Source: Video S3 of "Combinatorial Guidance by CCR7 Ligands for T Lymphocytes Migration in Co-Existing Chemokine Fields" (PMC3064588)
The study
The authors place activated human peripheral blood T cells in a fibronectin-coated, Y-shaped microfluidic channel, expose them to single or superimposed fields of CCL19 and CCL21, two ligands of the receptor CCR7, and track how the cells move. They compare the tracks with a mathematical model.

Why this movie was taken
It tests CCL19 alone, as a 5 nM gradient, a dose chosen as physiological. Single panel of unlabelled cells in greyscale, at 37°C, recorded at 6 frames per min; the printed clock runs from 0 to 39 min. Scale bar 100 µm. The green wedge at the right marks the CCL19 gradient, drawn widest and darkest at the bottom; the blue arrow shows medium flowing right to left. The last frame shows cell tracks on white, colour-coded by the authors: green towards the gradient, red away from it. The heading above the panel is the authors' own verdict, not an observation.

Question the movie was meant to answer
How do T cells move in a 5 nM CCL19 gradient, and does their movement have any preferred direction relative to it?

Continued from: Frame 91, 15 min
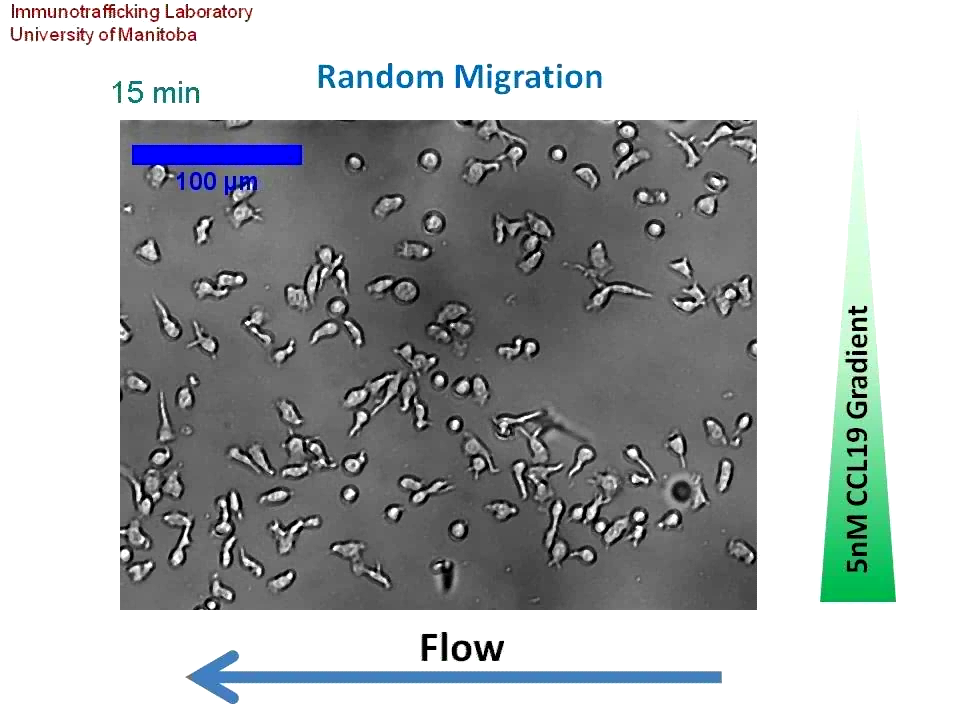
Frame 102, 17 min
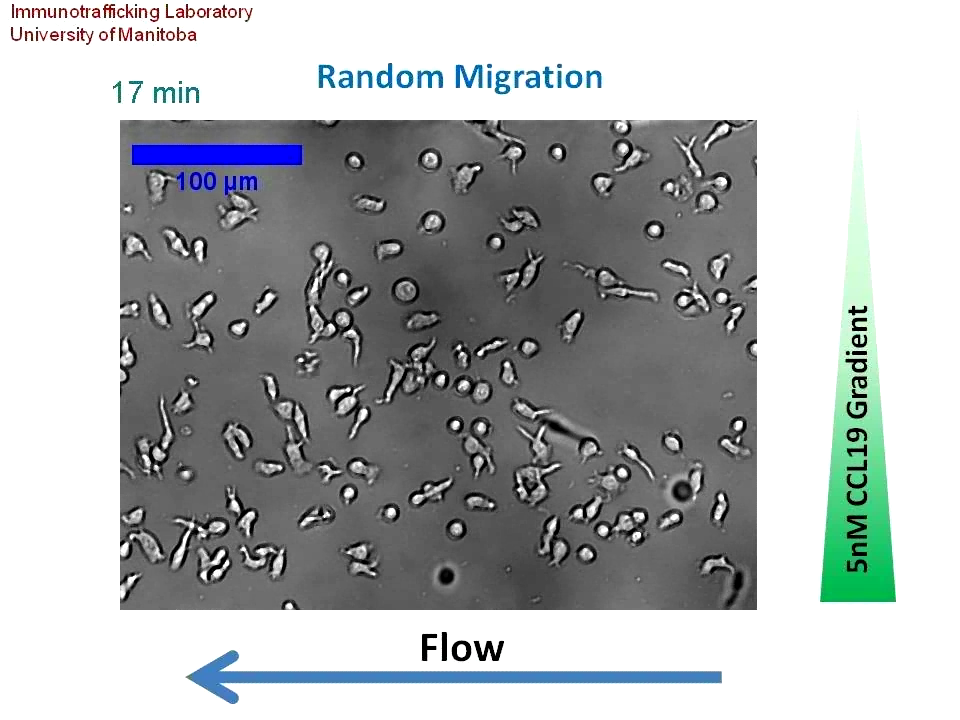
The T cells continue to choose headings cell by cell, even when they start in contact and see nearly the same CCL19. Downstream of the centre, a short chain breaks into three: one member crawls over 20 µm toward high CCL19, one about 15 µm toward the low side, and one stays close by. A neighbouring pair also splits, one cell going far toward the low side. This favours internally generated actin fronts over a shared CCR7 cue, though a weak bias could still hide.

Other cells assemble: a member of the loose clump slots between its neighbours, making a continuous string along the gradient.

Flow moves poorly held material. A multi-lobed body, possibly a dying, blebbing cell, lodges against the central clump for about a minute and then jumps nearly 60 µm downstream within 10 s, far too fast for crawling.

The dark cell that had been moving across the flow stops, contracts from a smear to a disc within about 40 s and stays there. Together with its earlier stretching and travel, this suggests an attached cell outside the focal plane that has stopped crawling.

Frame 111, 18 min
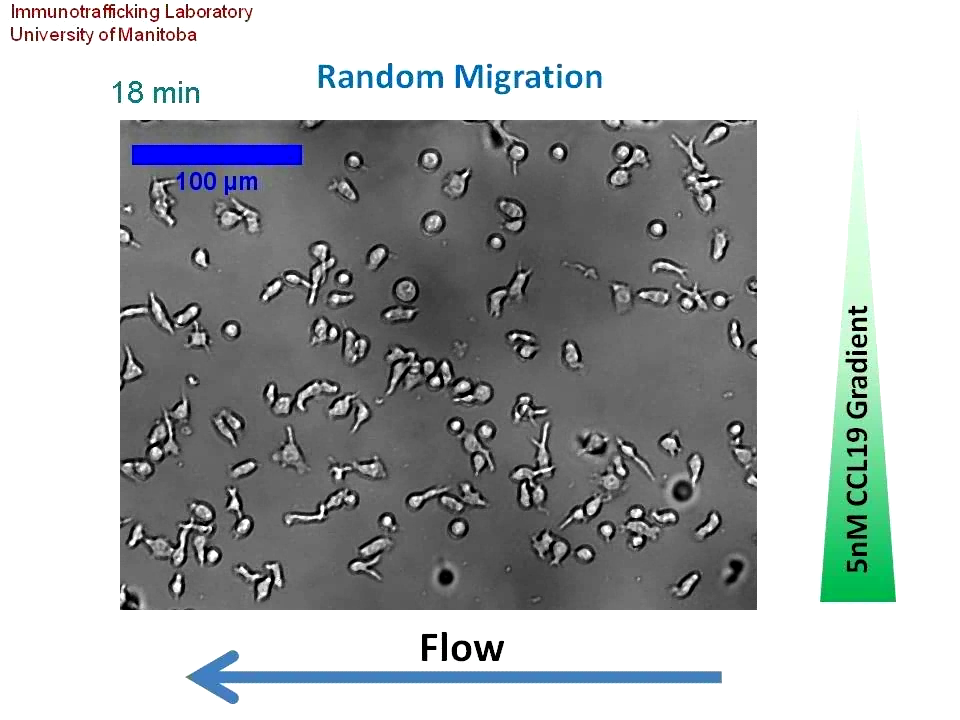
The T cells still steer separately, and contacts come and go as they pass. Upstream of the centre, a cell slides off the end of a rod-shaped neighbour, shifts about 15 µm upstream and toward high CCL19, and broadens into a spread body. The thin strand it leaves behind is not its torn tail: the same strand has lain there since the start while cells crossed it, so it is probably debris or an old membrane remnant stuck to the fibronectin.

The string along the gradient breaks. Its broad lower member keeps a thin process toward the low side, while the others stay nearby and one stretches upstream to new neighbours. Isolated cells again disagree: an oval cell upstream of the centre moves steadily about 18 µm toward high CCL19, while one in the low half goes downstream and slightly toward the low side. A weak bias is neither shown nor excluded.

The multi-lobed body vanishes, probably washed away. A blurred, smeared cell compacts at its upstream end, which suggests active contraction while anchored rather than drift.

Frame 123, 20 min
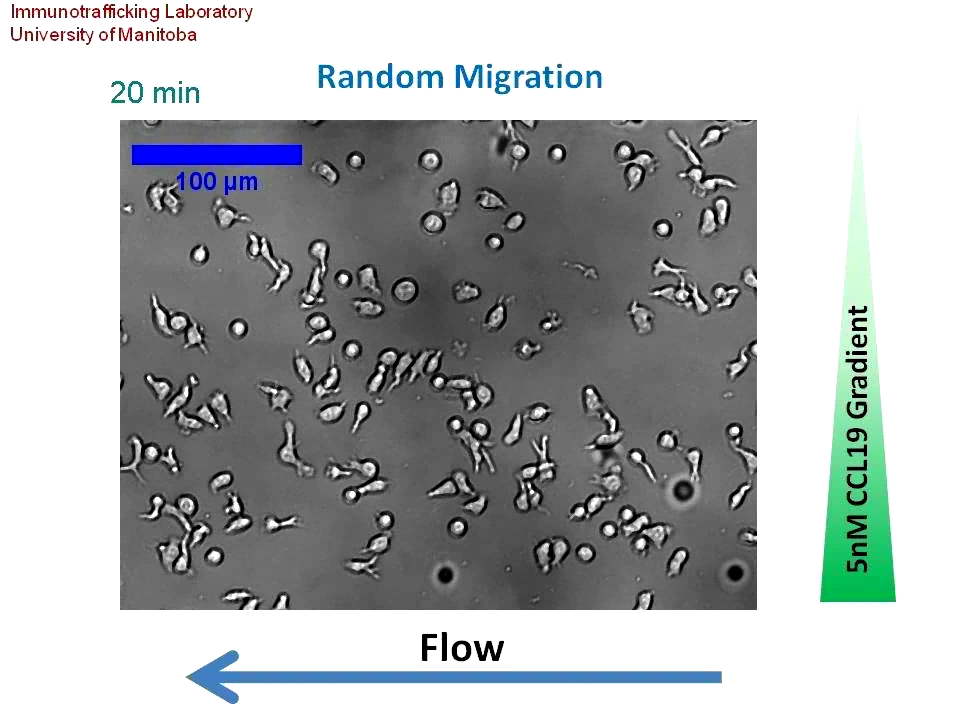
Some T cells hold a heading for minutes, a persistence that can mimic guidance in a short view. The oval cell upstream of the centre travels steadily over 20 µm farther toward high CCL19 until it reaches cells beside a dark body, and the broad cell beyond it adds about 16 µm upstream and toward the high side. Stable actin fronts and myosin-rich rears could sustain this without CCR7 steering, though weak chemotaxis would look similar.

Other cells still conflict. Just downstream of the central clump, a pair splits: one member rounds up and stays, while the other crawls toward high CCL19 and meets a cell coming about 15 µm toward the low side. A wavy pair in the high half separates in opposite directions along the flow.

The clump loosens into slender, side-by-side cells. Many cells now sit round and still, and the population's typical pace has fallen below its opening value. The blurred cell near the upstream edge finishes rounding up in place.

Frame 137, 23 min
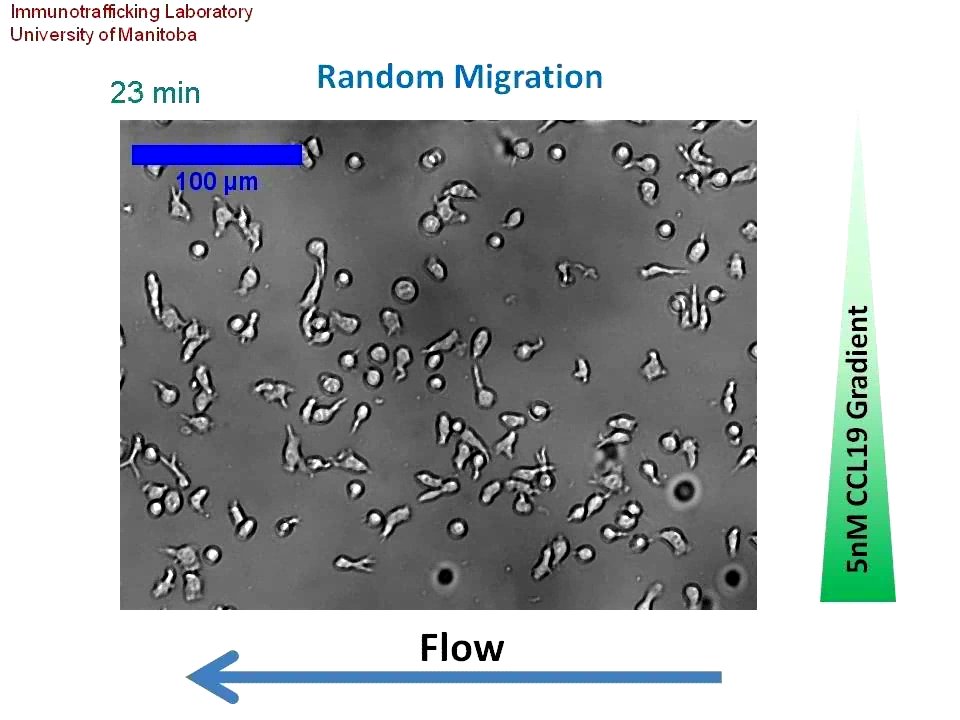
The T cells combine short runs of persistent crawling with loss of polarity, and the population is slowing: its typical pace is now about 2 µm per min, against about 3 in the first minutes, and cells cover less of the fibronectin. Weaker adhesion or protrusion could cause this.

Headings still differ. The broad cell upstream of the centre continues about 25 µm toward high CCL19. An oval cell nearer the middle also moves about 16 µm that way, toward a long process that an anchored cell extends to meet it. The run of the more upstream oval cell breaks up among the cells it reached, and a small cell leaves that group and crawls about 25 µm toward low CCL19 and downstream. A pair in the low half splits, one cell crawling toward low CCL19 and the other about 18 µm downstream.

The slender row at the central clump breaks up. Some members become round, probably as myosin II contraction outpaces protrusion and adhesion, while one stays elongated and shifts toward the low side. Farther downstream, a cell leaves its round, stationary neighbour and crawls over 20 µm to a longer one.

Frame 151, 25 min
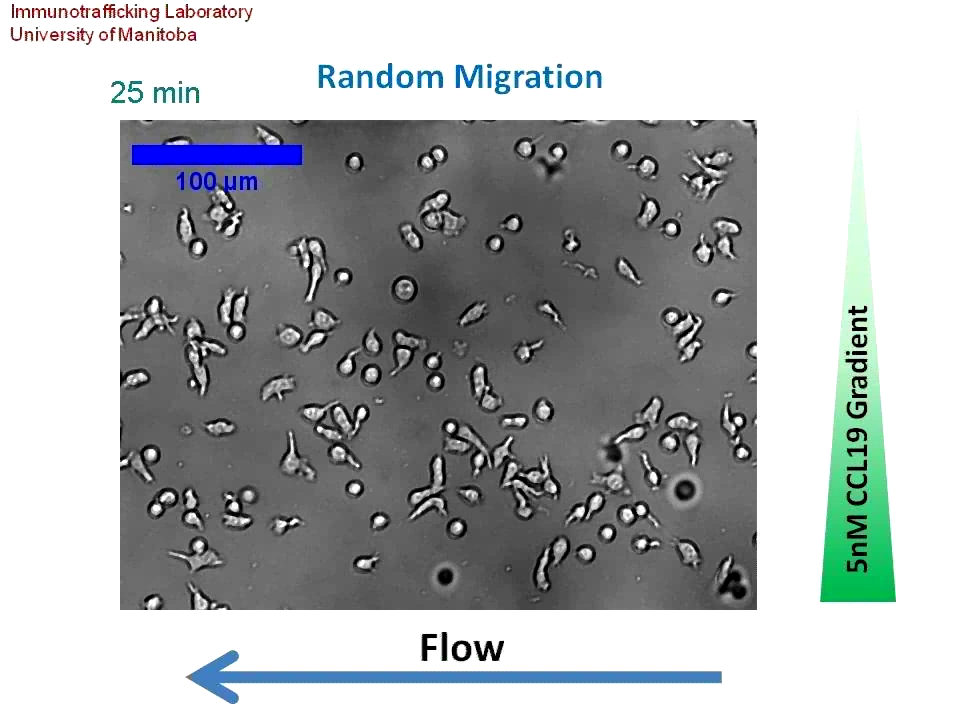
The T cells keep up persistent runs. The oval cell near the middle moves about 15 µm farther toward high CCL19 as the anchored cell's process shortens between them, and ends alongside that cell. A cell in the high half advances about 25 µm the same way. A rounded cell downstream of the centre elongates and follows suit, presumably by rebuilding an actin front.

About twice as many clear movers head up the gradient as down it, but one of the longest runs opposes it: the small, isolated cell upstream of the centre covers nearly 40 µm toward low CCL19 and downstream. Another crawls about 20 µm upstream to join neighbours. Weak CCR7 steering and chance persistence cannot yet be separated.

A small, irregular cell crawls on across the fixed strand toward the low side and leaves the strand unchanged, which fits inert debris rather than part of a living cell.

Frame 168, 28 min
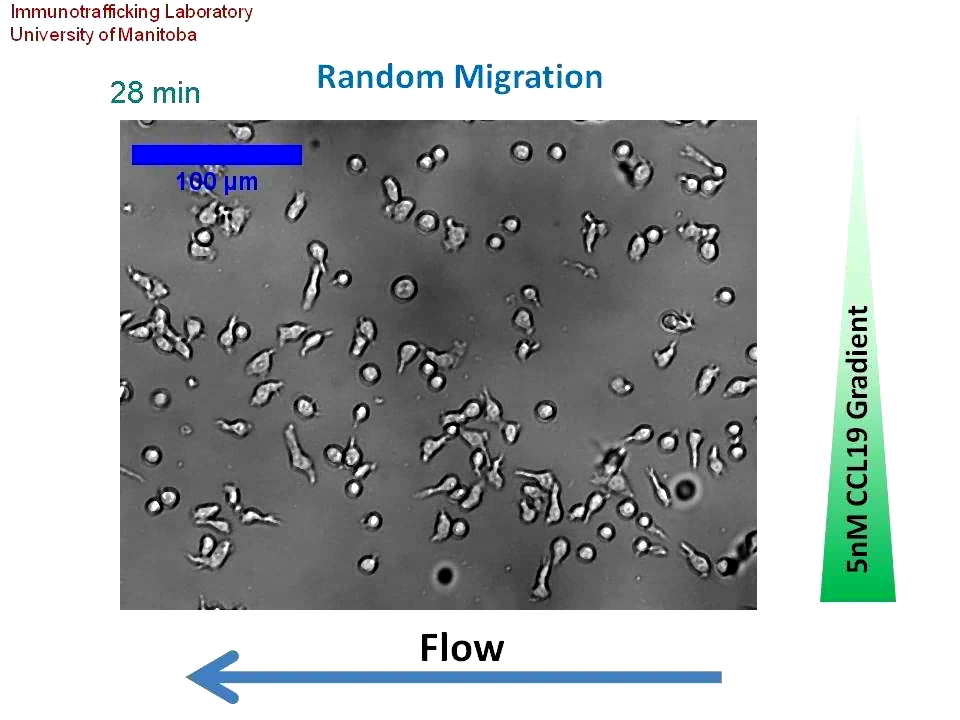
The T cells' most striking single runs now go down the gradient or against the flow, but the population does not follow them: clear movers toward high CCL19 still outnumber those toward low about two to one. Single long runs are therefore a poor guide, and weak CCR7 steering remains possible. In the low-CCL19 half near the downstream edge, a side-by-side pair splits: one cell crawls steadily over 40 µm toward low CCL19 and joins a clump, while the other shifts toward the high side. A cell leaving a nearby trio also goes about 25 µm toward the low side. Conversely, members of a small cluster downstream of the centre move about 15 µm toward high CCL19, while their neighbour withdraws its tail and rounds up, perhaps through myosin II contraction.

Upstream of the centre, an elongated cell crawls nearly 30 µm against the flow. A dark, blurred cell at the low-CCL19 edge covers about 40 µm the same way, stretching and compacting as it goes. Drag cannot explain this, which supports active crawling on another surface.

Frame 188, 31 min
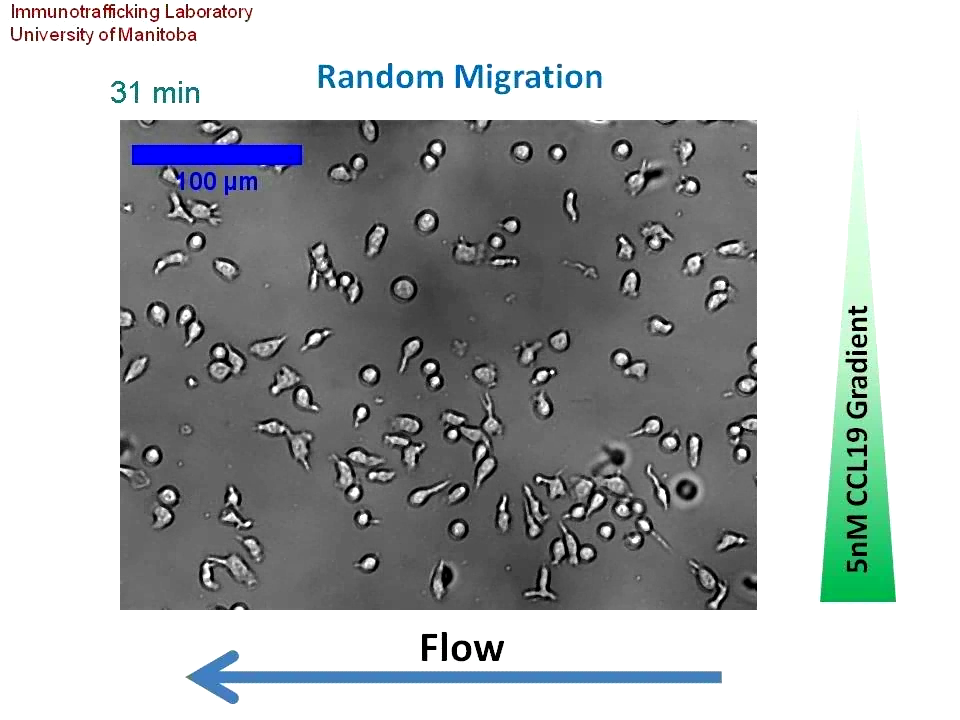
The T cells still take opposite headings along the CCL19 gradient, although more of the clear movers go up it than down. Downstream of the centre, a touching pair crawls together nearly 30 µm toward the low side and joins other cells, so adhering cells can sometimes coordinate their fronts, perhaps by one leading the other. Against this, a cell in the high half moves nearly 30 µm toward high CCL19, and an oval cell in the low half goes over 20 µm the same way. The first ends up overlapping a dark, blurred body, which supports the idea that such bodies lie in another plane.

Flow does not align the cells. In the downstream half, one cell travels about 25 µm with it to meet neighbours, while another covers a similar distance against it and docks on a long, anchored cell.

The cluster at the downstream edge disperses. A round cell nearby develops a tail yet barely moves, so polarisation alone does not ensure net traction.

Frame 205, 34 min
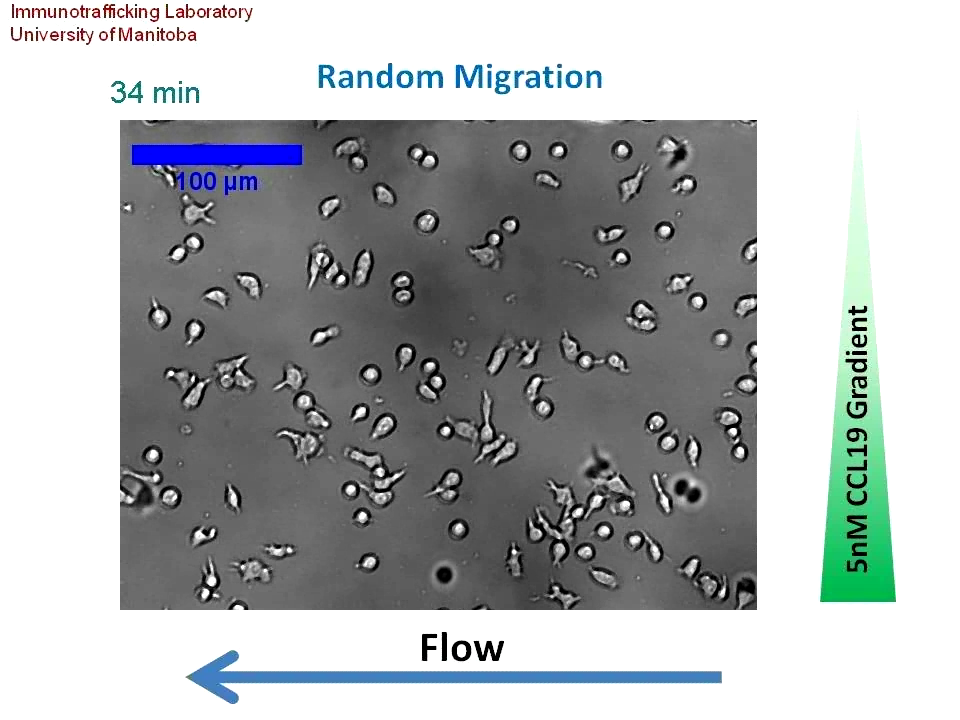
Two T cells divide rather than migrate. In the low-CCL19 half, the once broad, anchored cell that rounded up at about 13 min, and has stayed spherical and still for some 20 min since, elongates along the gradient, pinches at its waist and becomes two smaller round cells, still touching, within about 80 s. An actomyosin ring probably drives this constriction. The long, immobile round phase before it fits mitotic rounding, which suspends crawling. In the high-CCL19 half, a dark, out-of-focus disc does the same slightly earlier: it elongates, pinches and becomes two equal discs within about a minute, with no second body approaching. Out-of-focus bodies therefore include living cells. Division fits an activated, proliferating population, and some other stationary round cells may also be in mitosis.

Motile neighbours keep following separate courses, though clear movers toward high CCL19 exceed those toward low by about two to one. A cell leaves the central cluster and travels steadily about 45 µm downstream, slightly toward low CCL19, until it meets another cell. Near the downstream edge, one crawls nearly 25 µm against the flow to join a group, while an oval cell in the low half advances about 17 µm toward high CCL19.

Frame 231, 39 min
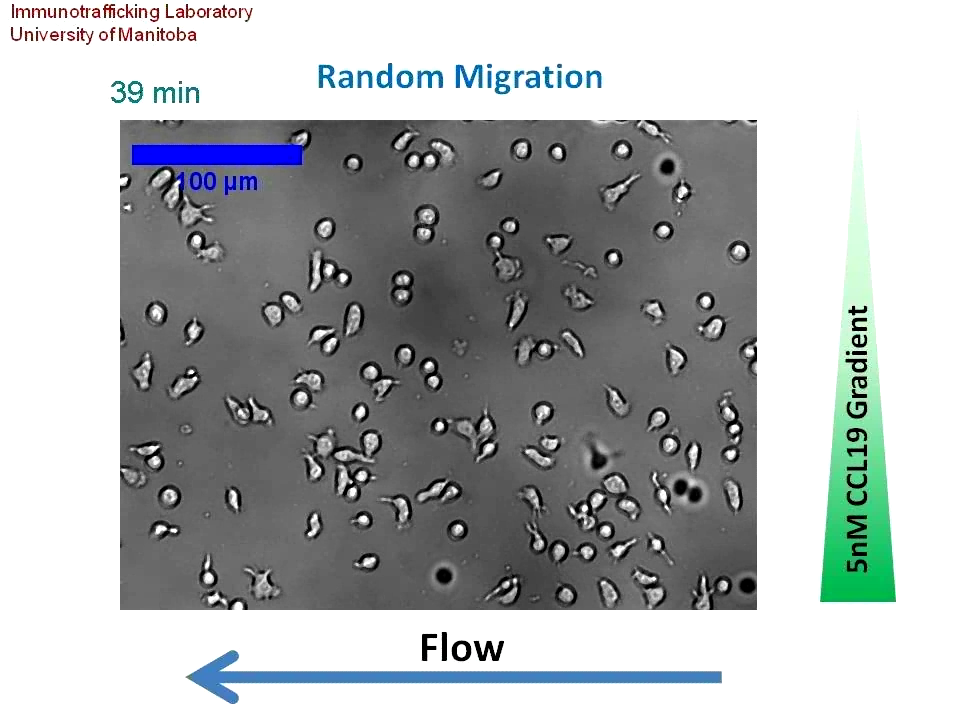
The T cells still choose headings independently, even from a shared starting point. In the low-CCL19 half, a touching pair splits: one cell crawls nearly 40 µm downstream and slightly toward low CCL19, while the other goes about 30 µm upstream and toward high CCL19. They began with almost the same chemokine exposure, so separate actin fronts and perhaps mutual repulsion explain the split better than CCR7 steering. Near the middle, a rod-shaped cell moves steadily about 30 µm toward the low side, while a cell leaving a nearby group goes some 25 µm toward the high side. Over the whole field, movers toward high CCL19 modestly outnumber the others, and the typical pace is down to about half its opening value.

Both pairs of presumed daughter cells remain compact, together and in place, consistent with recent division. A similar-looking pair nearby arises differently: a motile cell reaches a stationary round one, overlaps it and rounds up on its high-CCL19 side. A pair of round cells is therefore evidence of division only when the pinching itself is seen, as it was in both dividing cells.

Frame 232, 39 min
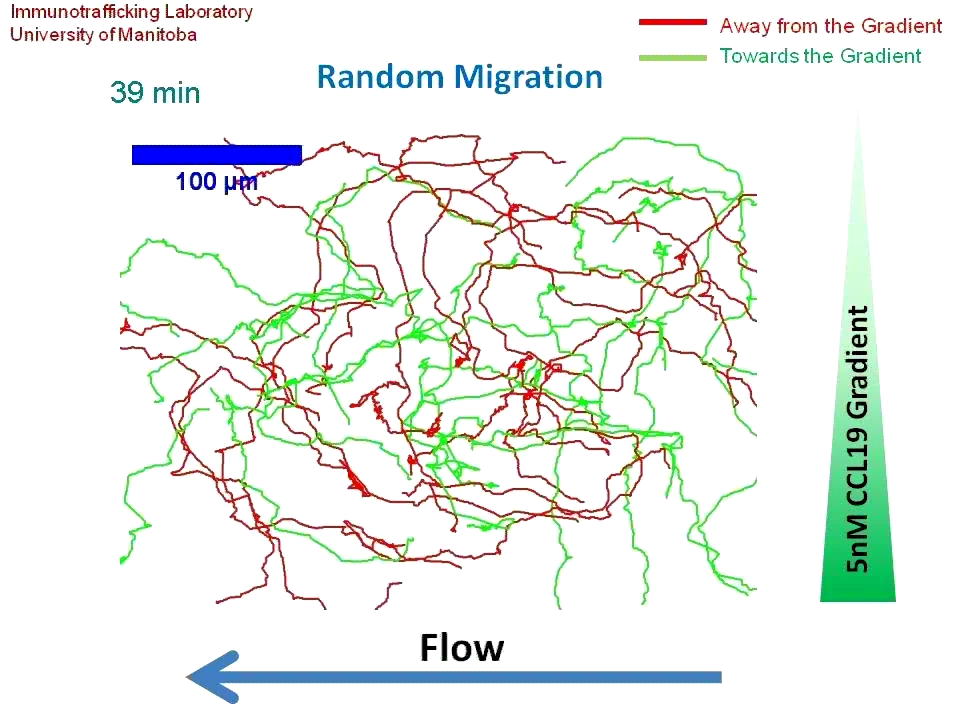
Over the whole recording, the T cells crawl actively but 5 nM CCL19 does not steer them strongly as a population. The authors' tracks ending nearer to and farther from the CCL19 source interweave throughout the field, with slightly more drawn length toward it (about 3.4 mm against 2.7 mm). Averaged over time, cell movement along the gradient is close to zero, but the average hides a change: cells lean downstream and slightly toward low CCL19 for the first 12 min, then weakly toward high CCL19. Late CCR7 steering could do this, as could correlated movement of neighbours.

Individual cells differ in persistence: some travel roughly 100 µm or more along smooth, curving paths, while others leave tight knots, probably from repeated repolarisation, anchored shape changes or arrest. Several long, fairly straight up-gradient paths occur in the high-CCL19 half, but long opposing paths elsewhere offset them.

CCR7 occupancy may differ too little across each cell, or desensitisation may blunt the difference (CCL19 internalises most surface CCR7 in T cells, PMC12807514), leaving internally generated actin fronts in charge. The two-way coding hides displacement size, so the weak lean needs proper single-cell statistics. Without a chemokine-free control here, CCL19 could still be stimulating motility without directing it.

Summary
Activated T cells crawl by gripping fibronectin, probably through β1 integrins, while actin pushes out a front and myosin II contracts the rear. CCL19 could bias that front through CCR7. Many cells are polarised at 0 min and crawling by 1 min, and they repeatedly extend, reverse, round up, pair and part. For about 12 min the population leans downstream and slightly toward low CCL19; afterwards the downstream lean fades and movers toward high CCL19 become the larger group. Runs against the flow (12, 28 min) show active traction, while sudden downstream jumps (1, 17 min) show drag on poorly held material. Touching cells often split in opposite directions (17, 39 min). The population slows steadily, from a typical 3.2 to about 1.7 µm per min, as more cells round up and they cover roughly a fifth less of the surface than at the start. Two cells divide at 31–34 min; one of them had rounded up at 13 min.

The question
In 5 nM CCL19 the T cells move actively, and over the whole recording their net movement along the gradient is indistinguishable from zero (chemotactic index about 0.02, 95% range −0.05 to 0.10). This makes strong sustained chemotaxis unlikely and agrees with the authors' verdict, "Random Migration". The average is not uniform, however: an early lean away (about −0.14) gives way after 12 min to a weak lean toward CCL19 (about 0.13, range 0.03 to 0.22). These values come from automatic tracking that loses cells in contact and did not recover the authors' chemotaxis in the small 100 nM CCL19 movie, although it did recover attraction in the 100 nM CCL21 gradient and repulsion in the mixed field. A weak, late bias is therefore possible, not established. In the closing frame, toward and away tracks interweave. Without a chemokine-free control, the movie cannot show whether CCL19 stimulates motility.

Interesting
1. The cells slow by about half over 39 min while more of them become round. The study's uniform 100 nM CCL21 movie slows similarly, so CCL19 is probably not the sole cause; imaging stress, weakening adhesion or CCR7 desensitisation could contribute. I am fairly sure of the slowing and unsure of the cause. Score speed and shape over time without chemokine, with CCR7 blocked, and under reduced illumination.

2. The lean along the gradient reverses at about 12 min. Early drag on weakly attached cells, slow gradient formation, or late CCR7 sensing could each explain it; so could chance correlation among neighbours. The uniform CCL21 movie shows no comparable late lean. My confidence is low to moderate. Track every cell by hand in replicates, and image the gradient with a fluorescent tracer.

3. One broad, anchored cell rounds up at 13 min, stays spherical for 20 min and pinches into two at 34 min; an out-of-focus disc divides at about 32 min. Mitosis therefore removes some cells from the motile pool. I am confident of both divisions, but not of how many other round cells are mitotic. A live DNA dye would show this, and dividing cells could then be excluded from tracking.

